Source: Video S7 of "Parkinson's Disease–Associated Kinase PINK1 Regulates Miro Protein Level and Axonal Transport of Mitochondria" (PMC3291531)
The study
The authors use Drosophila and cultured cells to study the Parkinson's disease genes PINK1 and Parkin and the mitochondrial transport protein Miro. In living, anaesthetised third-instar larvae they film mitochondria in motor neuron axons of different genotypes.

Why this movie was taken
It is one of a set comparing genotypes, and shows a larva with RNAi knockdown of Marf, a mitochondrial fusion protein. It helps test how mitochondrial length relates to transport. Motor neurons (OK6-Gal4 driver) express mitoGFP, which labels mitochondria green. Single panel: a segmental nerve lies horizontally, near the ventral ganglion, which is to the right. Movement to the left is anterograde (away from the cell bodies), to the right retrograde. Just before recording, a central stretch of about 61.5 µm was photobleached for 30 s, so that labelled mitochondria entering it from either side can be followed. Laser-scanning confocal, one frame every 2 s for 300 s; field about 98 µm wide. Scale bar 10 µm.

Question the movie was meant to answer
When Marf is knocked down, how do axonal mitochondria look, and how many move, in which direction and how fast?

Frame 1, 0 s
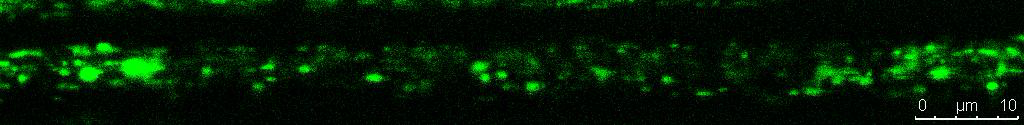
Motor neuron axons run bundled in this segmental nerve, and mitoGFP reports their mitochondria. Known from other work, axonal microtubules point their plus ends outward: kinesin-1, coupled through Milton and Miro, carries mitochondria toward the synapses, and dynein returns them to the cell bodies. Many stay docked to supply ATP and buffer calcium locally. Marf, the fly mitofusin, joins outer membranes. With less of it, fission should outpace fusion and leave shorter organelles, and Marf mutants do have small, round mitochondria (PMC4215535), so the experiment asks whether small mitochondria travel differently.

Most mitochondria here are separate round or short oval bodies around 1 µm long, with few extended threads. That is compatible with a fusion deficit but does not show one: many in the wild-type larva of the same set are also short, only slightly longer (about 1.1–1.2 µm), and 1 µm is close to what this imaging resolves. A few intense masses 2–4 µm across sit in the distal, unbleached part. They could be swollen mitochondria or clusters, perhaps from several overlapping axons, and saturated signal hides their structure.

The bleached stretch retains only a dim haze of resident mitochondria between brighter flanks, making it a background against which arrivals can be followed. Bright mitochondria already lie within it, some about 30 µm from either edge. They may have entered during the 30 s bleach, which would need roughly 1 µm/s, or escaped full bleaching. One frame cannot reveal direction or speed.

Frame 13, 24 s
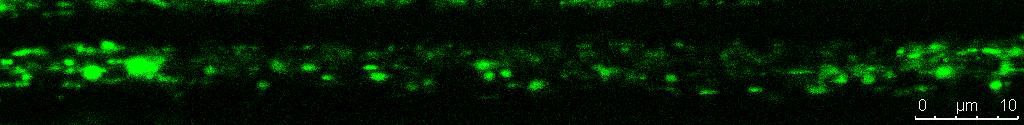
Motors are carrying a minority of mitochondria both ways, while most stay docked, so Marf knockdown has not abolished transport in either direction. Two small mitochondria in the distal bleached stretch travel retrograde, probably on dynein. They start almost together, but one covers about 9 µm between 4 and 16 s (roughly 0.7 µm/s), then halts beside a stationary mitochondrion. The other advances only about 5 µm over the whole interval, with a pause. Overlap with a docked neighbour does not show fusion, since they may lie in different axons.

Near the proximal edge, a small mitochondrion creeps about 4 µm anterograde (0.15 µm/s), and diffuse material shifts 2–3 µm the same way, probably kinesin-driven. Such slow net movement could reflect frequent pauses or motor opposition.

Most bright bodies deep in the bleached stretch stay put apart from a slight shared drift, making recent arrival less likely than incomplete bleaching, though arrival followed by docking remains possible.

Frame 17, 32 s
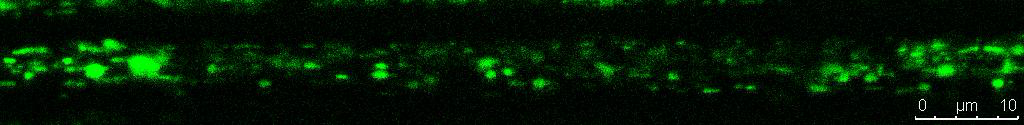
Dynein is probably driving a fast retrograde run in the distal flank, so short mitochondria in these Marf-knockdown axons can still move at about 1 µm/s. One roughly 1 µm body covers about 4 µm between 24 and 28 s before its signal is lost among its neighbours. Nearby, a dimmer mitochondrion that had been still leaves a round, stationary one after 28 s and moves about 1.7 µm retrograde by 32 s. This could resemble fission, but two overlapping organelles separating is equally plausible.

Inside the bleached stretch, another retrograde mitochondrion gains only about 1.2 µm, in steps separated by a near-pause. A second slides about 0.7 µm by 26 s, then stays beside a docked neighbour; the two remain resolved, so contact here has not led to visible fusion.

Anterograde movement remains slow: a small proximal body creeps less than 1 µm and diffuse material about 2 µm. Most mitochondria stay docked.

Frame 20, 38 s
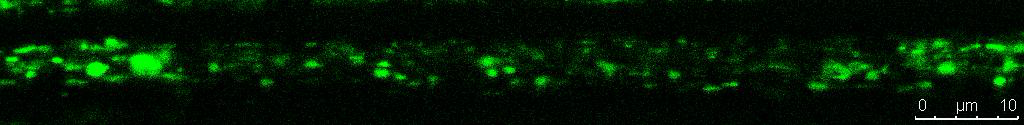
Dynein is probably driving a sustained retrograde run inside the distal bleached stretch. A small mitochondrion, probably the one that earlier gained only 1.2 µm, covers about 5.5 µm in 6 s (roughly 0.9 µm/s). It is fastest at first, overlaps the lower of a docked pair at 36 s, and emerges on the proximal side by 38 s, leaving both behind. It neither fused nor docked there, probably because it runs on another track or in another axon, so overlap alone is poor evidence of fusion.

A dimmer mitochondrion separates from a stationary neighbour after 34 s and moves retrograde at roughly 0.7–1 µm/s. It probably passed that neighbour, though fission cannot be excluded.

Anterograde movement persists but is slow. One small body in the distal flank creeps about 1 µm outward, and another in the proximal bleached stretch advances 1–1.5 µm toward a stationary mitochondrion. Most others remain docked, so the difference in speed lies among the few movers.

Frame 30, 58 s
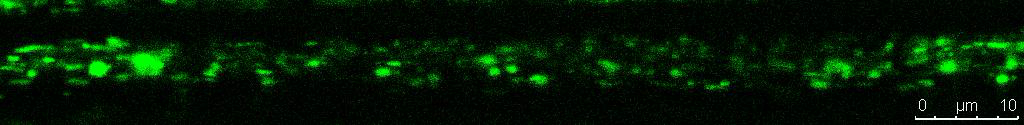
Dynein is probably bringing distal mitochondria back into the bleached stretch, the clearest entries so far. A short body, emerging beside the large distal mass by 44 s, runs about 8 µm retrograde by 58 s (near 0.6 µm/s) and ends next to a stationary mitochondrion. A second follows more slowly and stops against another. They look like one elongated signal at first, so either fission or two neighbours separating is possible.

The earlier fast runner continues for about 13 µm in 20 s (roughly 0.65 µm/s on average). It threads past a docked cluster before overlapping another stationary mitochondrion, so a single short organelle can sustain long-range transport. Another mitochondrion passes the docked pair; as it leaves, the upper member shifts about 1.4 µm retrograde and then settles. That member is the mitochondrion that ran in from the distal side and halted here at about 16 s, so it carries its own retrograde motors; these explain the step more simply than tethering to the passer-by, which remains possible.

Anterograde movers manage only about 1–2 µm each, in the distal flank and near the proximal edge. Most mitochondria remain docked, and fast runs are still only retrograde.

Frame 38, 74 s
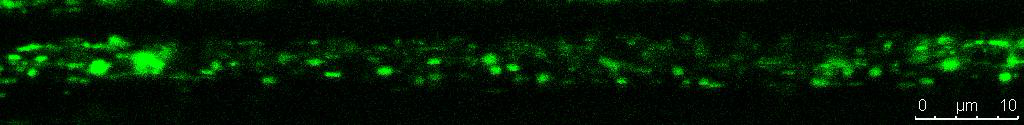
Dynein is probably restarting paused mitochondria one at a time, so the retrograde runs here are stop-and-go. The long-distance runner stays overlapped with a stationary mitochondrion until about 60 s, separates by 66 s, then covers roughly 5.4 µm from 68 to 74 s (about 0.9 µm/s). Its neighbour stays behind as a round body, so the two most likely overlapped without lasting fusion.

The mitochondrion that had entered from the distal flank barely moves until 60 s, travels about 6 µm by 72 s with a burst near 1 µm/s, then stops. The upper member of the docked pair creeps at first, then leaves its partner and reaches about 1 µm/s by 74 s. No runner passes it this time, which favours its own motors over tethering for its earlier step.

In the proximal bleached stretch, the slow anterograde mitochondrion appears to overlap its stationary neighbour and emerge distally, gaining about 2 µm (0.13 µm/s), although the two could have exchanged roles. Most others remain docked.

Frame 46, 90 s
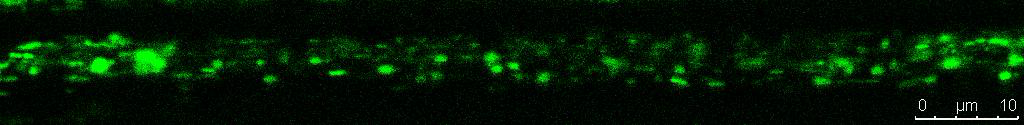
Oppositely directed motors are now visibly at work side by side in the proximal bleached stretch. The long-distance runner makes a last quick retrograde step to 76 s (about 0.8 µm/s), nearly pauses until 82 s, then resumes at roughly 0.4–0.5 µm/s, probably under dynein. A small, dim mitochondrion, distinct by 80 s, travels the other way, overlaps the runner near 84 s and emerges distally. It covers about 3.5 µm by 90 s (0.35 µm/s), the fastest clear anterograde run so far, so kinesin-driven transport is not limited to creeping. Both continue, with no sign of lasting fusion.

On the opposite side of the nerve a dimmer, rounder mitochondrion makes the longest run of the interval, about 11 µm retrograde from 76 to 90 s (near 0.8 µm/s), passing several residents before it stops. The runner's pause is therefore a local affair, not a nerve-wide slowing.

The slow anterograde body clearly leaves its stationary neighbour and advances about 2 µm (0.13 µm/s), supporting its earlier emergence; by 90 s it overlaps the runner. The mitochondrion that left the docked pair halts after 76 s and slips back about 1 µm anterograde while its neighbours stay put, consistent with opposing motors or elastic recoil. Near the distal flank, a dim one moves retrograde by 2–3 µm. Most remain docked.

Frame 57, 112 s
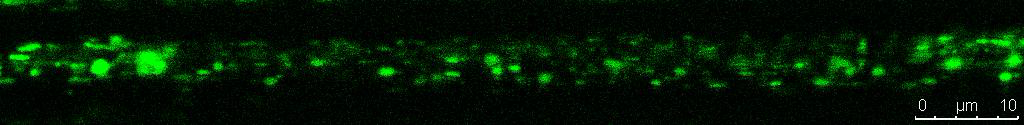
Single mitochondria are probably switching between kinesin- and dynein-driven movement. The one that left the docked pair drifts about 1 µm anterograde until 100 s, moves about 4 µm retrograde by 108 s, then appears about 2.3 µm back by 112 s (roughly 0.6 µm/s). If it is the same organelle, this is the fastest anterograde step so far, too long for simple recoil; a swap with a hidden neighbour is less likely.

Dynein probably restarts the mitochondrion that had entered from the distal flank. It rests until 98 s, then covers about 11 µm in 14 s (0.8 µm/s), passing a large docked mitochondrion that stays behind.

The long-distance runner passes another docked body, slows to about 0.2 µm/s, then speeds up to nearly 0.8 µm/s after 108 s. Nearby, a small body pauses, then creeps about 2.3 µm anterograde (0.16 µm/s). At the proximal edge another advances about 2 µm, mostly after 104 s. Neither passing leads to lasting fusion, and most mitochondria remain docked.

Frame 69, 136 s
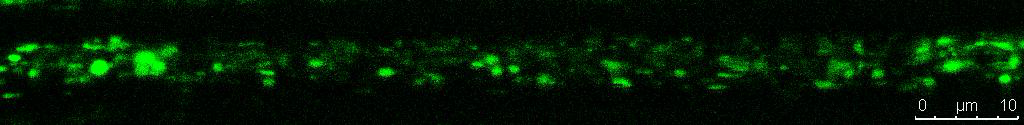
Dynein is probably carrying a mitochondrion right through the bleached stretch and out toward the cell bodies. The long-distance runner passes the docked body at the proximal edge near 118 s and continues into the unbleached flank, about 13 µm by 132 s (0.65 µm/s), growing dimmer. Pauses included, it has probably come about 59 µm since the start.

Two more retrograde runs proceed meanwhile. The mitochondrion that had entered from the distal flank covers about 8 µm by 120 s (1 µm/s), overlaps a docked mitochondrion, emerges by 126–128 s and leaves it behind, averaging about 0.7 µm/s. The one that had reversed near 108 s lies beside it at 112 s but creeps only about 2.4 µm the same way with a long pause, so similar short organelles differ in motor activity or docking rather than size. Distally, the second mitochondrion to have entered, parked against a stationary one since about 56 s, moves about 5 µm after 120 s and halts next to another, both still resolved.

Anterograde movement returns to creeping: two small proximal bodies advance 1.5–2 µm (about 0.1 µm/s or less). One is still separate from the incoming retrograde mitochondrion at 134 s, each on its own side, and overlaps it at 136 s. Most mitochondria remain docked.

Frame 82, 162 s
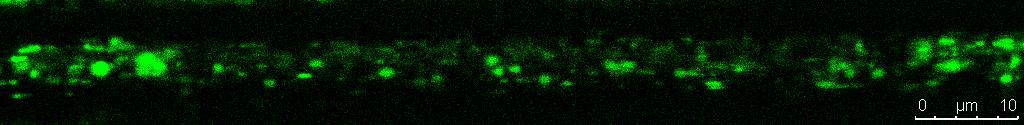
Dynein and kinesin are probably carrying two short mitochondria past each other in the middle of the bleached stretch. They had approached from opposite sides, and the elongated 136 s signal resolves by 140 s into a brighter body and a dim one, each continuing in its original direction. The brighter body runs about 9 µm retrograde by 158 s (0.4 µm/s; peak near 0.7), ending over a docked mitochondrion. The dim one waits until 144 s, moves about 4.5 µm anterograde by 158 s (0.3 µm/s), then stalls. Because both were distinct before they met, this is a crossing, not fission, and any contact left no lasting fusion.

Another mitochondrion, probably the one that had reversed near 108 s, leaves the distal side of a docked cluster, covers about 9 µm retrograde by 144 s (around 1 µm/s) and 6 µm more by 154 s, then halts against a docked neighbour. Their signals abut but keep two peaks, so fusion is not shown. A single mitochondrion can thus pause for tens of seconds, step backward and still resume a long retrograde run.

The distal mitochondrion that had halted restarts retrograde at only 0.14 µm/s, while a small proximal one creeps about 4 µm anterograde (0.17 µm/s). Most stay docked, and anterograde runs remain slower.

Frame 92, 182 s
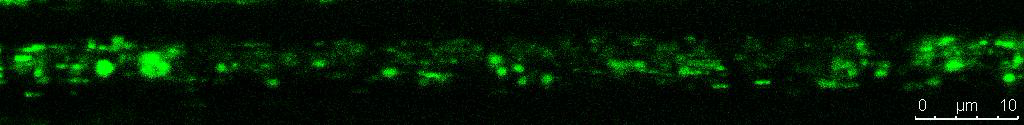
Dynein is probably restarting retrograde runs at both ends of the bleached stretch. The brighter runner that stopped over a docked mitochondrion separates from it between 162 and 168 s, peaking near 1 µm/s, then halts by 172 s about 4.5 µm on. A dimmer body stays where they overlapped, which supports docking or overlap without lasting fusion.

Distally, a short mitochondrion, probably the one creeping before 162 s, covers about 6 µm by 172 s (0.6 µm/s) and overlaps a docked one. A dimmer follower runs at just over 1 µm/s toward the same spot. By 182 s a bright elongated signal lies about 4 µm beyond, so at least one probably passed, though residents there blur its identity.

Kinesin probably carries a small mid-stretch mitochondrion about 4 µm anterograde (0.2 µm/s), past a docked body it leaves behind. A proximal one advances 1.5–2 µm, mostly by 166 s, then stops. Most others remain docked.

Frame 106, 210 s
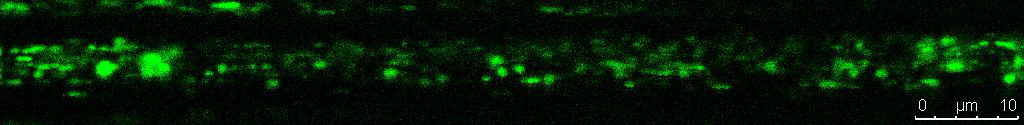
Dynein is probably driving a cluster of retrograde runs, the longest now carrying a mitochondrion out of the bleached stretch. That short oval body, probably the one that entered beside the distal mass by 58 s and last halted at 172 s, covers about 16 µm in 28 s (0.6 µm/s), passes a docked mitochondrion and reaches the proximal flank.

The elongated signal at 182 s soon separates into two bodies, leaving dim residents behind, so both runners had passed. The brighter one halts from 192 to 204 s exactly where it meets the slow anterograde mitochondrion coming the other way. From 206 s they part, the longer, brighter body still going retrograde and the small dim one anterograde. Their shared pause allows brief contact in one axon, but each keeps its size and direction, so they neither fused lastingly nor rebounded. The other runner emerges beyond the docked cluster by 196 s and covers 10 µm in 14 s (peak 1.1 µm/s).

A fourth creeps until 196 s, crosses docked mitochondria, runs about 7.5 µm (0.75 µm/s) and stops by 206 s. It passes a smaller body that had come anterograde earlier and paused from about 168 s; that one then restarts anterograde at 0.2 µm/s, probably under kinesin. Their different sizes argue against swapped roles. Most others remain docked. The mitochondria appearing beside this nerve are probably a neighbouring nerve drifting into view.

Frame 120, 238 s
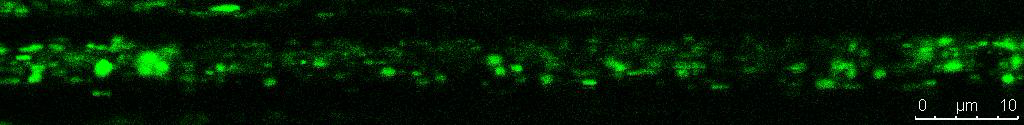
Kinesin probably sustains two of the longer anterograde runs so far, while dynein keeps sending short mitochondria home past docked ones. The small mitochondrion that parted from a retrograde runner at 206 s covers about 6.5 µm anterograde by 234 s (0.27 µm/s), overlapping a docked mitochondrion at 228 s and emerging distally. Nearer the cell bodies, the one that restarted near 202 s gains nearly 7 µm over the same 24 s (0.28 µm/s), passes a docked body at about 216 s and reaches another by 238 s. Anterograde movement is slow but can be persistent.

One retrograde runner covers about 11 µm by 228 s (0.6 µm/s; peak near 0.8), passing a docked mitochondrion that stays behind. Another crosses a docked body, gains about 7 µm between 214 and 230 s, then halts and slips back about 1 µm. The one leaving the bleached stretch probably advances 5–6 µm farther into the proximal flank by 220 s.

In the distal flank, two mitochondria from opposite sides stop against the same docked body, one anterograde by 220 s and one retrograde by 234 s. The joined signal could be fusion, but overlapping axons explain it as well. Most others remain docked.

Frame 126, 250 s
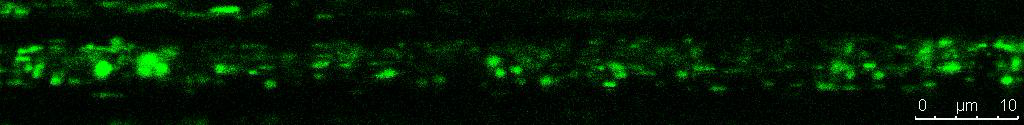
Dynein is probably still restarting paused mitochondria, and the joined distal-flank signal now comes apart, which weakens the earlier suggestion of fusion. Its round lower member steps about 1.3 µm retrograde between 242 and 244 s (0.6 µm/s), then creeps at 0.1 µm/s. The V-shaped remainder resolves into two bodies by 250 s, one shifting about 0.6 µm anterograde. They are probably overlapping organelles, although fission could also produce this. Nearby, a small mitochondrion travels retrograde to the end of an elongated one and stays there. Contact is plausible, but fusion is not shown.

The clearest long run approaches the docked cluster at the proximal edge, seems to cross it, and emerges toward the cell bodies by 250 s, about 7 µm in 8 s (0.9 µm/s). Distally, a dim body passes a docked mitochondrion, gains about 4 µm by 246 s and halts. Mid-stretch, a bright one waits until 246 s, jumps 1.6 µm retrograde and stops again.

Kinesin probably keeps the slow anterograde mitochondrion going as well: it merges with a docked one at about 242 s and shows on its distal side by 250 s, about 3.5 µm on (0.3 µm/s). Most others remain docked.

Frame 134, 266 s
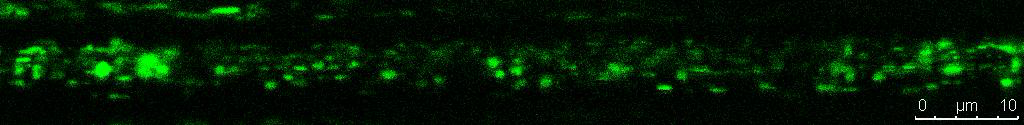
Dynein probably carries several short mitochondria home past docked ones. In the distal flank, the round body that had left the joined signal creeps until 252 s, then speeds up, overlapping a large round mass at 260 s and emerging on its proximal side by 266 s. It gains about 6.5 µm (0.4 µm/s; peak near 0.8), and the mass stays put, so overlap again leaves no lasting fusion.

Mid-stretch, the bright mitochondrion that had hesitated moves about 5.4 µm by 260 s (0.5 µm/s; fastest at first, near 0.9), then stalls beside a docked one. The long-distance runner covers about 3 µm by 256 s, then slows among proximal-flank mitochondria.

In the distal bleached stretch, one small body runs about 3 µm retrograde by 256 s and stops, while another on a neighbouring path gains about 7 µm by 266 s (0.5 µm/s). Between them, the slow anterograde mitochondrion leaves the docked one it had just crossed and travels about 3.5 µm farther out (0.2 µm/s), probably under kinesin. Having approached that docked body from its proximal side, it crossed it and was not split from it. Most others remain docked.

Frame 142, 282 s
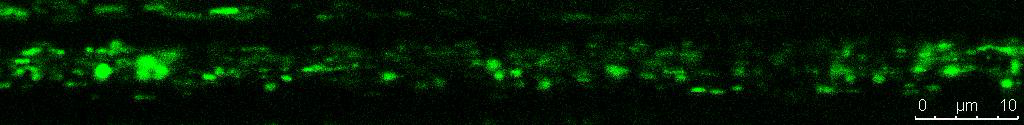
Dynein probably brings the same short mitochondrion that crossed the round mass in the distal flank on into the bleached stretch. It goes under the large distal mass after 268 s, reappears on its proximal side by 276 s and by 282 s has gained about 8 µm (0.5 µm/s; peak near 0.85). It was distinct on the distal side before it disappeared, so it passed the mass rather than budding from it. Below the mass, a dim body creeps about 2 µm the same way.

Kinesin probably drives the slow anterograde mitochondrion about 5 µm farther out (0.3 µm/s), among its quickest stretches; by 280–282 s it overlaps a small mitochondrion that had halted after its own retrograde run.

Toward the proximal edge, a bright, short mitochondrion shifts less than 1 µm back and forth until 276 s, then runs about 3 µm retrograde, reaching 1 µm/s, and ends beside a docked one. Opposing motors or a tether releasing could explain the delay. Along the same path, a small mitochondrion moves about 2.5 µm anterograde by 276 s (0.25 µm/s), then stalls.

In the distal bleached stretch, several small bodies line up into a thin thread about 5 µm long. They were separate before, and one had only just arrived by a retrograde run, so alignment is likelier than fusion. Most others remain docked.

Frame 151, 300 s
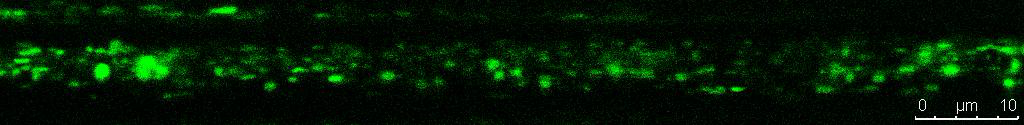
Dynein probably completes one more smooth run: the mitochondrion that had passed both distal masses covers about 12 µm more by 300 s (0.65 µm/s; peak just over 0.8). It passes docked bodies and overlaps a small one from 292 to 294 s. That body is left behind about 1 µm retrograde and then slips back. It had itself halted there after a retrograde run at 258 s, so its own motors or brief tethering could explain the step. The distal piece of the thread separates and creeps about 0.9 µm anterograde, supporting alignment rather than fusion.

Kinesin probably carries the slow anterograde mitochondrion clear of that small halted body by 284 s and about 3.5 µm outward in all. If it is the same organelle throughout, it has crossed about 54 µm from the proximal edge in 300 s (0.18 µm/s). Near the proximal edge, a bright mitochondrion moves about 3.7 µm retrograde by 292 s, passes a dimmer one and halts over a docked one.

Over the recording, Marf-knockdown mitochondria are mostly short and docked. A minority move both ways: retrograde runs are fast and broken by halts, anterograde ones slow but persistent and of similar number. The wild-type larva of the same set shows the same contrast in speed, so that contrast is not specific to Marf loss.

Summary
Motor neurons move mitochondria along axonal microtubules, with kinesin-1 (through Milton and Miro) carrying them outward and dynein carrying them home, while others stay docked. With Marf knocked down, mitochondria are mostly short, separate bodies about 1 µm long, and most bright ones stay docked throughout. From the start a minority move retrograde, probably on dynein, in stop-and-go runs. One already inside the bleached stretch leaves it proximally near 118 s. Another leaves the edge of the large distal mass near 44 s and probably crosses the whole stretch, reaching the proximal flank by 210 s. A third waits, reverses near 108–112 s and still passes the proximal edge by 250 s. A further one passes both distal masses between 252 and 276 s. Anterograde movers, probably on kinesin, are slow but persistent: one probably covers about 54 µm from the proximal edge in 300 s, another at least 35 µm. Moving mitochondria repeatedly pass docked ones, and each other (136–140 and 192–206 s), without lasting fusion. The distal-flank signal that joined by 234 s came apart by 250 s. Brief contacts cannot be separated from overlap between axons.

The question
The movie answers partly. Mitochondria look short and round or oval at 0 s and remain so at 300 s, with a few large masses and rare elongated forms. Most are stationary. At least ten retrograde runners and at least eight anterograde ones can be followed for 5 µm or more, but bundled axons prevent a reliable moving fraction. Retrograde runs average about 0.4–0.9 µm/s, peaking near 1.1, with halts up to about a minute. Anterograde movement is usually 0.1–0.35 µm/s, with one step near 0.6 (108–112 s). Traffic in the two directions is roughly balanced; retrograde looks dominant because its runs are fast and bright. In the wild-type larva of the same set, anterograde movement is also slow and steady and retrograde fast, but anterograde traffic clearly outweighs retrograde. Mitochondria there are only slightly longer by the same measure (about 1.1–1.2 against 1.0 µm, near the resolution limit). Short mitochondria can therefore travel far and fast, but one larva per genotype cannot show that knockdown changed length or transport.

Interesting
1. Retrograde runs are fast and interrupted, anterograde ones slow and persistent. The wild-type movie shows the same, so the contrast probably belongs to the motors and not to Marf loss. The larger retrograde share here is what might reflect Marf, perhaps through the Miro–Milton complex, or just this nerve. In another study of fly larval axons, control speeds were closer, 0.23 µm/s anterograde and 0.28 retrograde (PMC4705540). Confidence is high for the contrast, low for the share. Kymographs from several larvae, with Marf rescue and *Drp1* overexpression, would separate Marf loss from shortness.

2. Masses 2–4 µm across in the distal flank barely move for 300 s, while a short mitochondrion passes two of them in turn. They could be swollen, damaged mitochondria or clusters, but they do not block every axon. Immobility is clear; identity is not. Membrane-potential dyes, single-axon labelling and electron microscopy would tell.

3. Movers sometimes halt where they meet another mitochondrion. Two going opposite ways pause together from 192 to 204 s and then part, and halted ones shift about 1 µm as a runner passes (42–48 s, 292–296 s). Brief contact or tethering is possible, but I am unsure, because both shifted bodies had arrived under their own motors. In control fly axons, moving and stationary mitochondria do fuse and divide regularly (PMC4705540). Two-colour photoconversion in single axons, with and without Marf, would show whether such meetings exchange contents.

